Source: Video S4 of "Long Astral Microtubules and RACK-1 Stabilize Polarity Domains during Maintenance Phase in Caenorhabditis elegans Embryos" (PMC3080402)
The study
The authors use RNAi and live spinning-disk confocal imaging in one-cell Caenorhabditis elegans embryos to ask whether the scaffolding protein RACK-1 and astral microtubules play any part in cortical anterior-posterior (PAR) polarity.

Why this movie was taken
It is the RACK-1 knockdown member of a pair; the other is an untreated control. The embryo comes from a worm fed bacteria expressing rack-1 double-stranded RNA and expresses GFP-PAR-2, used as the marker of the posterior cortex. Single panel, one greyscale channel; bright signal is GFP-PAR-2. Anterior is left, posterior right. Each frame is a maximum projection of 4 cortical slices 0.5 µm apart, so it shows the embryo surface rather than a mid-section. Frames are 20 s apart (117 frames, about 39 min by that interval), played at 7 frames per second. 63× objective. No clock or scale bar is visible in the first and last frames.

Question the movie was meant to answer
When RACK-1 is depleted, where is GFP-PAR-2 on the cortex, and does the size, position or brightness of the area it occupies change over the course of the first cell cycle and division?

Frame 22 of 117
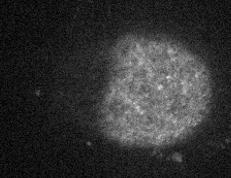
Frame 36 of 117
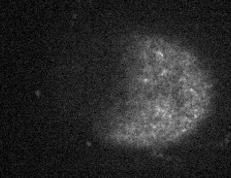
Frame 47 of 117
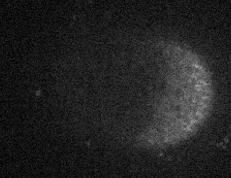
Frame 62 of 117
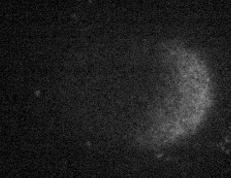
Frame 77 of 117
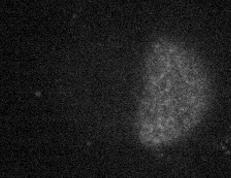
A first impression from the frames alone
A deep retreat may be deep because the pre-division phase is prolonged. Seen: the domain leaves its large extent around frames 27-36, reaches a thin crescent by about 50-57 and has a broad front again only at 77-83. By the stated 20 s interval, first clear retreat to broad recovery takes around 14 min and the already polarised first frame precedes probable cytokinesis by about 27 min. Established: that is slow for a C. elegans zygote, where nuclear envelope breakdown to cytokinesis takes only a few minutes. The notes report a roughly two-fold longer retreat than in the control. Inference: if retreat runs while a mitotic state lasts, slow progression alone could deepen it, without a direct RACK-1 role in PAR balance. RNAi, temperature, light damage or a misreported interval could cause the slowness.

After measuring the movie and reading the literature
Deep PAR-2 retreat: delay not shown
In one RACK-1-depleted worm embryo the PAR-2 patch shrinks deeply and partly recovers over about 11-14 minutes, but the one untreated embryo filmed the same way also retreats, less deeply and for about 12 minutes, so this pair gives no evidence that a longer retreat makes a deeper one.

What could not be tested comes first. S4 carries no nuclear or spindle marker, so mitotic phases cannot be timed in it, and there is one rack-1 and one control GFP-PAR-2 movie. The idea that long mitosis deepens retreat can only be weakened here, not refuted.

The retreat itself is real in S4. The GFP-PAR-2 area is broad until about frame 33, thins to a posterior crescent at about 48-58 and broadens again by 69-77. Midline length falls 61-65% and the excursion lasts 11.3-14.3 min.

The comparison behind the first reader's idea fails. A two-fold longer retreat than control is not found: control S3, measured the same way, retreats 42-53% over 11.7-12.3 min. One embryo of each kind therefore shows different depth with similar duration.

Three measurements speak against me. S4 regains only about 71% of its earlier length, the control about 96%, so the end point is partly a choice, and the shorter half-depth time in S4 is biased by it. S4 also stays broad for longer before retreating, though the starts are not matched. In the PAR-6 pair the rack-1 embryo takes about 14 min from pseudocleavage loss to furrow and the control about 8. The spindle-marked pair differs little, 14:40 against 13:00, and only 7:40 against 7:00 after nuclear envelope breakdown. So slowing is clear in 1 of 2 other pairs.

The cause of the extra depth is untested. The authors propose loss of support from astral microtubules, with shrinkage in 5 of 10 embryos; but their three-marker strain shows no significant change in mean asymmetry, and tbb-2 embryos with the shortest asters have a near-control mean tilt. A tilted boundary seen from one face would give a concave crescent, and rack-1 boundaries do tilt (16.7 against 4.6 degrees). In both PAR-2 movies the outline moves outward and the edge blurs during retreat, so optical section or shape probably contributes.

One by-product: the paper calls the control stable, but its control movie is not. Panel 2B seems to show frames 15-22, before the deepest frames 26-52, judged from polar body spacing. That is an inference from a noisy track.

The retreat and recovery are already in the source (Fig. 2E-G). The duration test is not, and I found no open paper that makes it. I put delay as the main cause at 15-20% and rate the finding of low interest.

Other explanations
1. Prolonged pre-division phase deepens the retreat (first reader): about 15-20%. For: longer plateau in S4; S2 slower than S1; incomplete recovery in S4. Against: retreat-to-recovery time close to control; published NEBD-to-furrow difference is only 40 s; dnc-2 and zen-4 are as long but reported stable. Decisive tests (nuclear marker with PAR-2, many embryos, delayed controls) not possible here.
2. True PAR-2 shrinkage through RACK-1/short astral microtubules (authors): about 35%. For: 5 of 10 embryos; A/P ratio about 0.56 vs 0.36 read from Fig. 2I; PAR-6 expansion in 4 of 7. Against: 5 of 10 show no retreat difference; three-marker strain shows no significant change in mean asymmetry; tbb-2 has the shortest asters (1.5 µm) but only 5.0 degrees mean shift, like control 4.6.
3. Tilted boundary seen from one face: about 25%. For: mean 16.7 vs 4.6 degrees (text of Table 1); S8 tilts by eye. Against: only one face of S4 imaged, untested.
4. Section depth or shape change as a major contributor: about 30%. For: outline expands and returns with the retreat in 2 of 2 PAR-2 movies, blurred edge; sudden S3 recovery together with polar body loss at frames 55-56. Against: the lower rim also retreats in S4 frames 46-55 (by eye).
5. Bleaching or threshold drift alone: <5%.
6. Misreported interval: not excluded; 20 s stated for all movies.
Rivals 2-4 can coexist, so figures do not sum to 1.

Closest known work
Nearest, opened: PMC3080402 (source). Same movie, same retreat and recovery. What is left: the duration comparison and the note that the control movie also retreats, one embryo each.
PMC3785961 (review, passages opened): the aPAR/pPAR boundary can be repositioned in mitosis and aligned with the furrow (rga-3/4); same recovery logic, no RACK-1 and no duration-depth test in the passages returned.
PMC3335856 (RAB-5, passages opened): endocytic depletion changes PAR-6 domain size (50% vs 59%) at pronuclear meeting; different gene, no timing link.
PMC4319824 (CDK-1/B cyclins and PAR-6) and PMC7859328 (PLK-1 review): search openings only, not opened. The source's ref. 30 (earlier RACK-1 paper) was not found in the open set. No paper testing PAR-2 retreat depth against phase duration was found; title/abstract search of open papers only.

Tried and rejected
Otsu area follows bleaching; replaced by local-plateau edges. Flank/midline split with a global background failed in the dimmest S4 frames. The 50%-recovery time is not used as evidence, because it is scaled to S4's incomplete recovery. NEBD cannot be placed in S4. Duplicate-frame check negative. Pixel matching to Fig. 2 impossible (figures not in the sandbox). PAR-2 perimeter in S7/S8 was not tracked; staged by eye and from the authors' stamps. No tool calls remain for further tests.

